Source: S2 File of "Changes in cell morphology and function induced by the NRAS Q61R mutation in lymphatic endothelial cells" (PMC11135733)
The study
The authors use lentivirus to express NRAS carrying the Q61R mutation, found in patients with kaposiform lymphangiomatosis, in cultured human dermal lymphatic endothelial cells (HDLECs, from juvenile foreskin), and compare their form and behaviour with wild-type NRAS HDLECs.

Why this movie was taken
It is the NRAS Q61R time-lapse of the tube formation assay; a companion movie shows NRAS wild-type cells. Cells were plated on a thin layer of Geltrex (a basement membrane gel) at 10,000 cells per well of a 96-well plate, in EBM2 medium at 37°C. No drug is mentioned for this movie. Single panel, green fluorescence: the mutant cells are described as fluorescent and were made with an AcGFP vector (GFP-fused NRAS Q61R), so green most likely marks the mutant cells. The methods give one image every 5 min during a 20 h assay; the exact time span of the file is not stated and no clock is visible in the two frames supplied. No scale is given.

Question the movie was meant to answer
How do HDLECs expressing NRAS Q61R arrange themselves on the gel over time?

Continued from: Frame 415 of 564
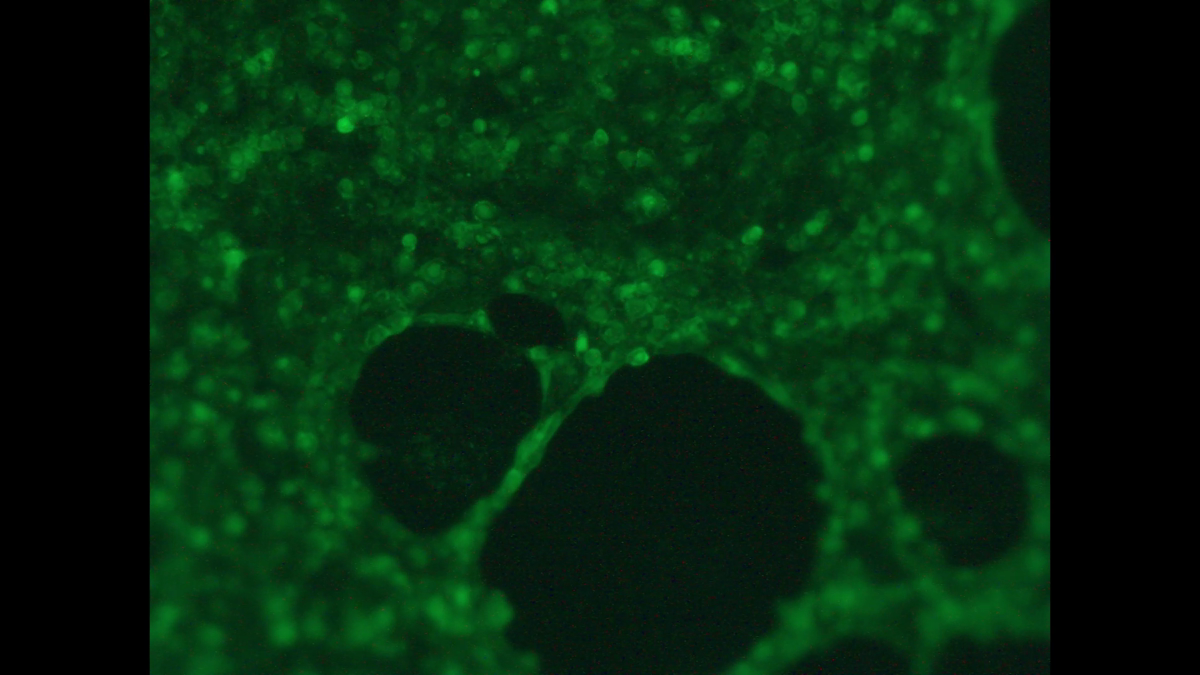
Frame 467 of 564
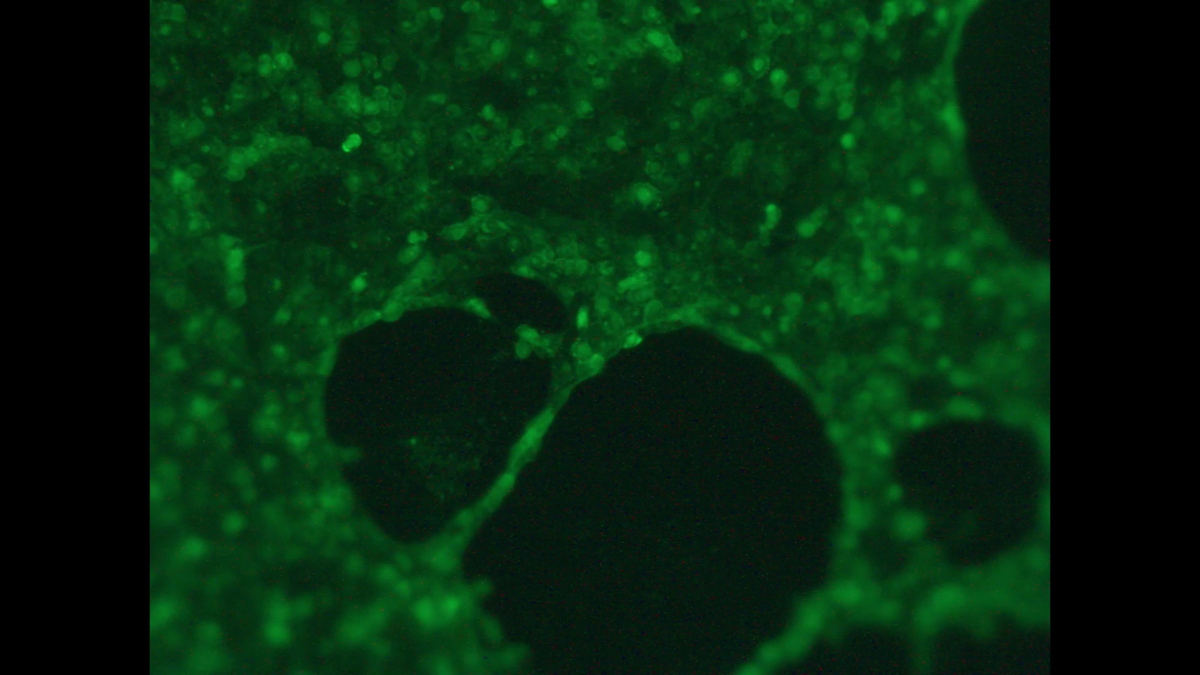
The mutant sheet keeps retracting around its holes, and the ends of its failed strand draw farther apart. The lower and upper paired gaps now open into each other: the remnant on one side tapers to a point along the rim, while on the other rounded cells gather into a clump that juts in. The dim speckle left between them does not rejoin, so these cells do not repair the link once it is lost.

The main cord, by contrast, stays unbroken, lengthens slightly and thins. The stretched cell that formed the left arm of its fork lets go of the cord early in the interval, shortens toward the clump and rounds up. The dim triangle it had bordered persists as a narrower, thin web of cell material. A cell that loses its lower hold under load would recoil in this way, so the cord is probably being reduced to its best-anchored cells.

The lower paired gap and the far-side gap each gain about a quarter in area and the largest about a sixth, while the bands toward the bottom margin thin. Rim cells again flatten and move outward together, and cells behind the lower paired gap's upper rim line up in a compacted band. Farther up, the crowded sheet with rounded cells persists.

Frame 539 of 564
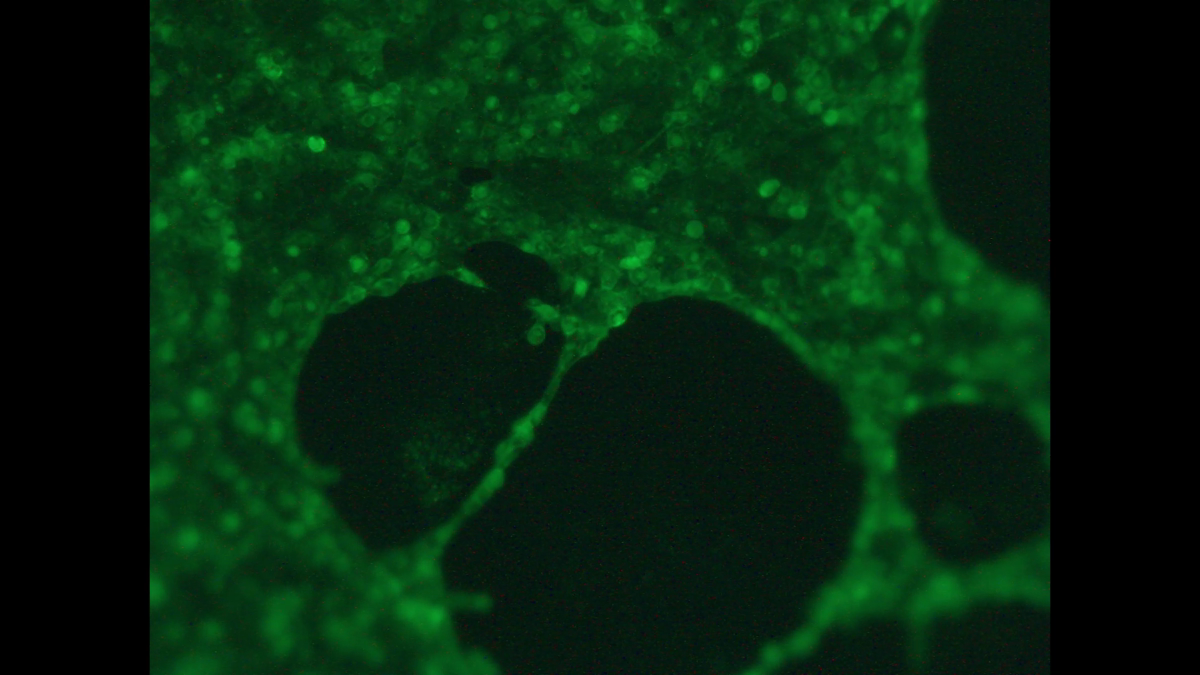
The mutant sheet is still retracting, and its tension is thinning the remaining bands toward a network. The joined paired gaps gain about a third in area, the far-side gap nearly as much, and the largest about a fifth in view, while the side-margin gap advances steadily. The far-side gap expands mainly on its upper and outer sides; its border facing the largest gap stays almost still. The tissue between those two therefore narrows mainly because the largest border moves in.

The main cord stays unbroken, but its upper end thins to roughly one cell across while thicker cell bodies bead its middle. Junctions and anchorage evidently still carry the load. The broken strand does not reform, and a rounded cell hangs from its clump, probably poorly attached.

A small new hole opens early in a thin part of the sheet above the paired gaps, then persists with little growth; local stretching may have torn it. Cells on the largest gap's lower border trail as a finger, suggesting stronger adhesion there. Farther up, rounded cells still shift and regroup over a broad sheet, so network formation remains local.

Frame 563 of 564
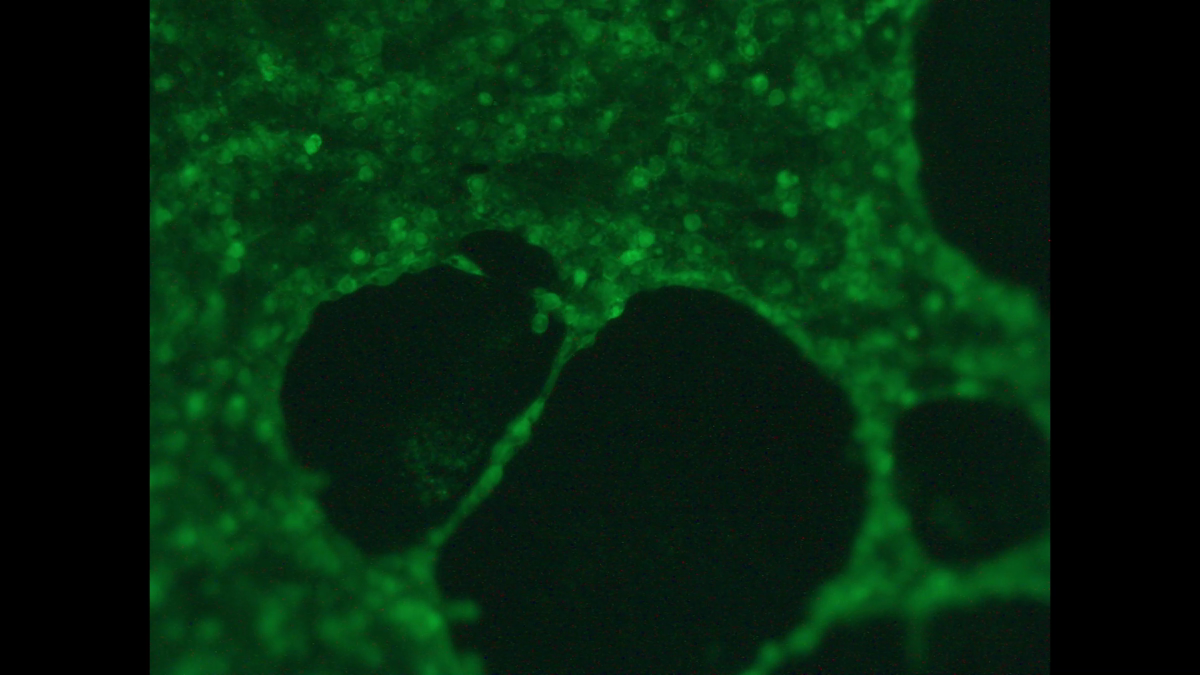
The mutant sheet is still retracting as the file ends, without reaching a stable arrangement. Over this shorter interval the lower paired gap gains about a tenth in area, the largest and far-side gaps around a twentieth each, and the side-margin gap advances. A spindle-shaped cell at the paired gaps' upper rim moves with the border, and the trailing finger is drawn slowly after its edge, both fitting a joined, contractile margin.

The main cord remains unbroken though slightly thinner, so its junctions and end anchorage still bear the load. The small tear above the paired gaps narrows to a faint slit, showing that the sheet can partly reseal small defects. Rounded cells above the largest gap swing around and draw together without flattening, consistent with weak attachment.

The final arrangement lies well beyond the opening picture: its holes are larger, the paired gaps have joined and the cord is much thinner. These mutant cells first formed a sheet, then local cords by retraction around holes. The wild-type companion takes another route, with scattered cells linking directly into cords, but its cells start at roughly half the density, so the difference cannot be assigned to Q61R.

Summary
The NRAS Q61R lymphatic endothelial cells behave as a coupled, contractile sheet on the gel. Each picture is held for three frames, so the file contains 188 pictures; at one per 5 min it would span about 15.6 h. Frame 1 is an out-of-sequence picture that belongs between frames 360 and 361.

At frame 5 the cells are mostly rounded and scattered. By frame 49 (about 1.3 h) they spread and join, and by frame 107 (about 3 h) small gaps are filling while the largest has already grown by two-fifths. By frame 163 retraction outweighs spreading at the two largest holes, and the largest grows about thirteenfold in visible area between frames 107 and 563. Borders move as joined units, probably under actomyosin tension carried by junctions, although yielding gel could contribute. Tissue between holes becomes a cord by frame 317 and a local meshwork by 415. One strand parts between about frames 378 and 400. At frame 563 holes are still widening.

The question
The mutant cells first arrange themselves as a crowded sheet with holes (frames 49–107). They do not assemble early into a branching network. Expanding holes then leave narrow cords and thick bands between them (frames 269, 317, 415 and 563), while a broad sheet with many rounded cells persists above the holes.

In the wild-type companion, separate cells link into cords within about 80–120 frames (2–3 h at the same interval), and these later gather into clumps and one main mesh. The comparison is not clean: the wild-type field starts with roughly half as many cells and is imaged by transmitted light. On Matrigel, other contractile cell types also make networks through growing holes, and denser seeding slows hole growth or leaves the layer whole (PMC6834294). Density alone might therefore explain the sheet-first route. The movie describes this field clearly but shows one field, partly out of focus, and cannot show that Q61R causes the pattern. Enlarged vascular channels have been reported for Q61R lymphatic endothelial cells in an in vitro model (PMC13458280).

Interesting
1. Small gaps close while large ones expand (frames 49–163). Spreading may win below a critical size and tissue tension above it, much like a film dewetting. In contractile cells on Matrigel larger holes also grow faster, and inhibiting myosin II slows them (PMC6834294). I am moderately sure, because few holes were followed. Test by patterning holes of defined size in mutant and wild-type sheets at equal density, with and without blebbistatin.

2. A dim speckled patch lies inside the lower paired hole from about frame 317 to the end, in nearly the same place while the sheet above retreats. It could be membrane or adhesion remnants left on a stationary surface, which would argue against the gel moving with the cells, unlike thicker Matrigel, where matrix and cells move together (PMC6834294). I have low confidence; debris or exposed plastic could look similar. Test with beads in labelled gel, plus membrane and integrin stains.

3. The main cord thins to less than a third of its frame-317 width by the end but holds, whereas the strand between the paired holes parts by about frame 400 and never reforms. Junction or anchorage strength may decide which links survive, though the cord also began with more cells. I am fairly sure of the difference, less of its cause. Test with VE-cadherin imaging, laser cutting and traction measurements.

